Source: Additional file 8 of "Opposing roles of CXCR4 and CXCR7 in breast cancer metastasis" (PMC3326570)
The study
The authors overexpress CXCR4, CXCR7, both, or an empty vector in the rat mammary adenocarcinoma line MTLn3. Both receptors bind the chemokine CXCL12. They grow these cells as tumours in the mammary fat pad of SCID mice and test what each receptor does in the steps of metastasis.

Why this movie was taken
It is the representative movie for tumours overexpressing CXCR7 alone, one of a set of four, one per cell line. The tumour (average volume about 1,300 mm³) was exposed by skin-flap surgery in an anaesthetised mouse and imaged by multiphoton microscopy. Green: GFP in the cancer cells. Purple: extracellular matrix (collagen) fibres, by second harmonic signal. Host cells are unlabelled and appear as dark shadows. Single panel; one frame every 2 min, 15 frames. Z-series were taken at 5 µm steps; whether the movie shows one plane or a projection is not stated. Scale bar 10 µm.

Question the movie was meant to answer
Do cancer cells overexpressing CXCR7 protrude or move within the living primary tumour, and if so how many and where?

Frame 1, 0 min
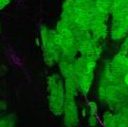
This is a living mammary tumour in which MTLn3 carcinoma cells, filled with GFP, share space with unlabelled host cells and collagen. In other work on MTLn3 tumours, motile cells extend actin-driven protrusions, often travel along collagen fibres, and are drawn by growth factors and chemokines from macrophages and vessels. CXCL12 acting through CXCR4 can drive such movement by G-protein signalling. CXCR7 binds the same ligand but mainly recruits β-arrestin and internalises CXCL12, so excess CXCR7 might remove the cue or reshape its gradient rather than make cells crawl. The movie tests whether these cells protrude or translocate.

At the start, the carcinoma cells are packed into broad, cohesive nests whose individual borders are hard to resolve. Dark, branching clefts separate the nests and probably hold host stroma or vessels; a small gap inside the central nest could be a host cell. Collagen is sparse here: one thin fibre runs from near the tapered tip of the central nest past a small isolated cell or cell fragment, with a diffuse patch in the wide cell-poor region. The nest edges facing clefts and this fibre are the likeliest sites for movement, but tapered or elongated shapes alone do not show that cells are migrating.

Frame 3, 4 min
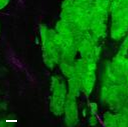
The carcinoma cells do not visibly crawl or send out protrusions in these 4 minutes; the tissue is carrying them passively. Around its middle, the central nest shifts about 2 to 3 µm, but the neighbouring nest across the cleft, the separate elongated cell group and the collagen at the same level shift the same way. The upper nest moves slightly in the opposite direction and the lowest cells hardly move. Breathing, pulse or slow tissue relaxation, sampled line by line during the scan, probably explains this better than migration, although the displacement alone would be a plausible crawling distance.

The tapered tip stays next to the thin fibre as both shift, so it has not advanced along the collagen. The gap inside the nest persists but becomes more triangular, while a smaller dark slit above it narrows. Host cells could be changing shape there, but a small change in focal depth would look similar.

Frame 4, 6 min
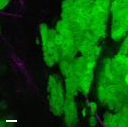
The tumour tissue springs back, and no cancer cell clearly crawls or protrudes. The lower central nest, the elongated group beside it and the nest across the cleft all move about 2 µm opposite to the previous shift, which brings them to within about 1 µm of where they began; the upper nest loses its small counter-drift and the lowest cells barely move. Cells separated by stroma would be unlikely to step out and back together, so a brief displacement by breathing or pulse now fits better than migration or steady relaxation.

The focal depth has probably changed too. A collagen fibre at the far stromal edge becomes longer and brighter within 2 minutes, too fast for matrix deposition, and the diffuse collagen patch brightens and does not come back with the cells as cleanly. A bright cell profile reappears at the far side of the neighbouring nest, but the recoil alone explains it, by carrying the profile back into the imaged field. The small cell beside the thin fibre looks rounder and more distinct from the profile below it, and the elongated group has a sharper end. Either could be active remodelling, but a slightly different optical section would give the same result. The nest tip again stays beside its fibre without advancing along it.

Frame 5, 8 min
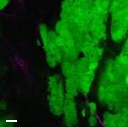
The cancer cells still do not convincingly crawl or protrude; the tumour is mainly being sheared. The middle of the central nest moves about 2 µm toward the cleft, carrying its internal gap and a bright spot on its cleft-facing edge. The upper nest margin drifts about 1 µm the other way, while the lower tip and the small cell below it barely move. The stroma-facing lobe therefore tilts, its lower end displaced and its upper end nearly fixed. Such graded displacement suggests breathing, pulse or relaxation during the scan, not migration.

The sharper end of the elongated group is blunt again, and the far stromal collagen fibre has faded. Fibres are unlikely to be built and lost within 4 minutes, so a fluctuating focal depth now explains both better, although rapid cell retraction remains possible for the former. The internal gap keeps its triangular shape as it moves, so any host cell inside is probably being carried along. The small cell stays beside its fibre, showing no progress along collagen.

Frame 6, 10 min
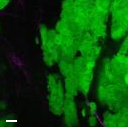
The tumour tissue recoils again: around the internal gap, the middle of the central nest moves about 2.5 µm away from the cleft, reversing the previous interval's shift and returning close to its starting place. The collagen patch in the cell-poor stroma moves almost the same distance in the same direction, while the bright spot on the nest edge and the neighbouring nest move less, about 1.5 to 2 µm. Collagen cannot crawl, so the nest and matrix are being carried together, by an amount that depends on their level in the scan. The upper tip of the stroma-facing lobe moves about 1.5 µm, mostly lengthwise, and the lowest cells stay nearly fixed. A second complete return favours breathing or pulse, sampled at different phases, over steady tissue relaxation.

Against this motion, no cancer cell clearly protrudes or advances. The internal gap becomes more domed and the notch at the cleft margin more sharply outlined, probably because the shear that distorted both has ended, though slight refocusing may add to it and unlabelled host cells could be changing shape there. More of the thin fibre is visible between the nest tip and the small cell, but that cell stays in place, so the fibre is not visibly serving as a migration track.

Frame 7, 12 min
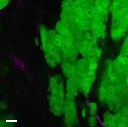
The tumour tissue swings back toward the cleft, nearly undoing the previous recoil, so its motion now looks like a back-and-forth oscillation rather than steady relaxation or migration. The middle of the central nest, with its internal gap and the bright spot on its edge, moves about 2.5 to 3 µm, and the stromal collagen patch moves a similar distance in the same direction. The upper nest, lower tip and small cell barely move. Breathing or pulse, sampled at different phases of each scan, probably drives this.

The cancer cells show no clear independent protrusion. A knob on the nest margin just below the cleft notch looks rounder, but it advances no farther than the tissue around it, so bending or refocusing explains it. The internal gap is triangular again, which weakens the idea that a host cell there was steadily changing shape. The fibre beside the small cell fades in part, probably through refocusing, and that cell still makes no progress along it.

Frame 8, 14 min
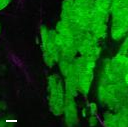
The tumour tissue recoils away from the cleft again, mostly undoing the last swing, which strengthens the case for oscillation driven by breathing or pulse rather than directed migration. The middle of the central nest shifts about 2 to 2.5 µm with its internal gap and bright edge spot, and the neighbouring nest and stromal collagen patch move the same way by a similar amount. The cleft between the nests keeps roughly the same width, so neither nest is visibly invading it. The lower tip and small cell again barely move.

The rounded knob below the cleft notch flattens into a smoother margin. A cancer cell could retract a protrusion this quickly, but the knob never outran its surroundings, so bending or refocusing remains likelier. The internal gap stays triangular as it is carried along, giving no sign of an actively moving host cell. More fibre reappears between the nest tip and the small cell, yet neither advances along it.

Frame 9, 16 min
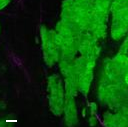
The tumour tissue pauses in its oscillation. The central nest, its internal gap, the bright edge spot and the stromal collagen patch all stay within about 0.5 µm of their previous positions. Sampling breathing or pulse at a similar phase would explain this, as would a temporarily quieter tissue, so the earlier swings need not follow a regular 2-minute cycle.

With little passive motion to mask it, this interval is a better test of cell activity, and the carcinoma cells still show no clear protrusion or translocation. The cleft-side notch keeps its width, so no cell is visibly withdrawing from it or wedging in. Inside the upper part of the central nest, the single oblique dark slit of the first frame has gradually become a pair of dark arms about 5 to 6 µm apart, with a brighter speck between them, and the newer arm is now nearly as dark as the older one. An unlabelled host cell could be spreading between cancer cells there, or a junction between them could be opening; a slow change in focal depth could also bring a second gap into view. The internal gap remains triangular, and the small cell looks slightly more domed without advancing along its fibre.

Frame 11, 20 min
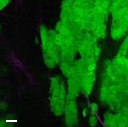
The tumour tissue stays almost still for another 2 minutes and then shears again. By 20 min the lower central nest and its bright edge spot have moved about 2.4 µm, and the elongated group and neighbouring nest nearly 2 µm, in the direction from the nest toward the cleft and partly toward the nest tip. The lower end of the stromal collagen moves with them, while its upper part barely shifts, so cells and matrix are again being carried together. The moving zone lies lower than at 8 and 12 min but matches the one at 4 min. The internal gap, at its upper edge, slips only lengthwise by about 1.6 µm and takes on the same taller outline as at 4 min, so the shear itself can explain that shape. A breath or pulse caught at a similar point in the scan would probably explain the repeat.

No cancer cell clearly protrudes or outruns its surroundings. The nest tip stays against the thin fibre as both shift, and the small cell makes no progress along it. A bright profile in the neighbouring nest drops from view because the same shift carries it past the edge of the imaged field. The two dark arms in the upper central nest persist at similar contrast, so they are not a one-frame flicker, though a slow focal drift is still possible.

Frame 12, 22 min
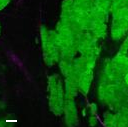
The tumour tissue recoils away from the cleft, almost fully reversing the shear seen at 20 min. The lower central nest, the elongated group, the neighbouring nest and the lower end of the stromal collagen all move back together, the cells by about 2 to 2.5 µm, and the bright edge spot returns by a similar amount. The cleft keeps roughly its width, so neither nest invades it. This return again fits breathing or pulse better than migration.

The nest tip looks sharper, but it shifts with the thin fibre and stays against it rather than advancing along it. A faint strand, probably the same fibre, now skirts the nest's underside, which suggests the tip rests on matrix that moves with it. The elongated group shows its lengthwise split clearly again, as deep as before the shear, so this is probably a border between two cells rather than new protrusions. A bright profile returns at the far side of the neighbouring nest as the recoil carries it back into the imaged field. The small cell shifts only about half a micrometre and makes no headway.

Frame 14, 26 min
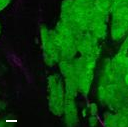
The tumour tissue has a second quiet spell, as long as the one from 14 to 18 min, and the carcinoma cells stay put throughout. The central nest, its internal gap, the bright edge spot, the elongated group and the neighbouring nest all hold position to within about 0.5 µm over 4 minutes. With so little passive motion to mask it, even slow crawling or a sustained protrusion of a few µm in this plane should show, and none does.

Small specks at the mouth of the cleft-side notch become more distinct. They might be thin cancer-cell processes or debris beside a host cell, but they do not extend into the cleft. The paired dark arms in the upper nest remain, about 5 to 6 µm apart, while the cells around them hold still; a host cell lodged between cancer cells or a slow focal drift would both fit. The strand beneath the nest fades and the tip blunts slightly, so the sharper tip at 22 min was probably not a lasting protrusion. The small cell and the profile below it stay in place and their dark border keeps about the same contrast, so there is no sign of division or detachment. The stromal collagen looks more diffuse, again too quickly to suggest matrix remodelling.

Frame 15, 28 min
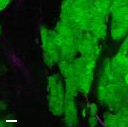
The tumour tissue stays quiet to the end, and the carcinoma cells still neither crawl nor protrude. The central nest, its internal gap, the bright edge spot and the neighbouring nest hold position to within about 0.5 µm. The speck at the notch mouth stays on the nest margin without reaching into the cleft, which weakens the idea that it was a growing process. The lengthwise dark line in the elongated group persists, still consistent with a border between two cells. The small cell looks rounder and remains beside its fibre; its tip-facing margin lies about 1.5 µm farther from the nest than at 0 min, a slight retreat or refocusing rather than an advance.

After 28 minutes, the nests have been rocked by about 2 to 3 µm yet are back within about 1 µm of where they started, with no clear net advance along collagen or into the clefts. The clearest lasting loss is in the tiny GFP-positive profile beside the stroma-facing lobe, which has lost about two thirds of its peak signal while the fragment near the fibre stays bright; death, uptake by a host cell or loss of focus could each do this. The stillness fits CXCR7 not driving motility here, perhaps because it scavenges CXCL12, but the movie shows neither the ligand nor a control tumour. Protrusions that are brief, thin or outside this optical section could also be missed.

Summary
GFP-filled carcinoma cells overexpressing CXCR7 form cohesive nests, separated by unlabelled clefts that probably hold stroma or vessels, with sparse collagen. At 4, 8, 12 and 20 min a band of tissue is displaced by about 2 to 3 µm; at 6, 10, 14 and 22 min it has returned, and it stays still from 14 to 18 and from 22 to 28 min. The band lies at nearly the same level at 4 and 20 min and higher at 8 and 12 min. Separated nests move together, stromal collagen moves with them in most steps, and the displacement reverses each time, so breathing, pulse or another external movement sampled during scanning probably drives it. At 28 min the nests lie within about 1 µm of where they began. The nest tip and small cell remain beside the thin fibre without advancing.

In other work, CXCL12 acting through CXCR4 can drive motility, whereas CXCR7 does not couple to G proteins or trigger typical migration responses but internalises CXCL12 for degradation [PMC2820091]. Scavenging could help keep these cells still, but the movie measures neither ligand nor signalling.

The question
I count no migrating cell and no clear, sustained protrusion among the CXCR7 cells, whether at nest margins, along collagen or in the clefts. In similar mammary tumour imaging, a cell counts as motile if it extends a protrusion at least half a cell diameter long [PMC3496141]; nothing here approaches that. The movie answers well for this field. The quiet intervals at 14 to 18 and 22 to 28 min are the best tests, and the displacements at 4, 8, 12 and 20 min should not be counted as motility. The knob below the notch (12 min) and the specks at its mouth (26 min) are only doubtful candidates. By contrast, in the study's movie of cells with both receptors, a cell at a nest edge extends a process of about 5 µm from 8 min on, so a protrusion of that size is detectable at this sampling. In the empty-vector movie only small changes appear, such as a tiny isolated cell or fragment changing shape. Thin, brief or out-of-plane protrusions could be missed, and one field per cell line cannot show that CXCR7 causes the inactivity.

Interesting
First, a tiny GFP-positive profile beside the stroma-facing lobe loses about two thirds of its peak signal from 0 to 28 min, while a similar fragment near the thin fibre stays bright. It could be a dying fragment, material taken up by a host phagocyte, or a process leaving focus. Confidence in the dimming is high; in any cause, low. Macrophage and death labels with full z-stacks would test this.

Second, in the upper central nest a single oblique dark slit gradually becomes two dark arms about 5 to 6 µm apart, the newer arm darkening over most of the movie. An unlabelled host cell could be spreading between cancer cells, or a junction opening; a slow focal drift could give the same result. Confidence in the change is moderate, in the cause low. The cleft-side notch also widens by about 1 µm, but mainly in the first 6 to 10 min and then no further, which argues against steady wedging or retraction. Labelled macrophages and a membrane marker, with motion correction, would distinguish these.

Third, nests and stroma are displaced repeatedly yet return, and the clefts roughly keep their width. The tissue seems mechanically coupled and largely elastic on this timescale (moderate confidence). Scanning gated to breathing and heartbeat, with strain mapping before and after collagenase, would test the driver and the role of matrix.

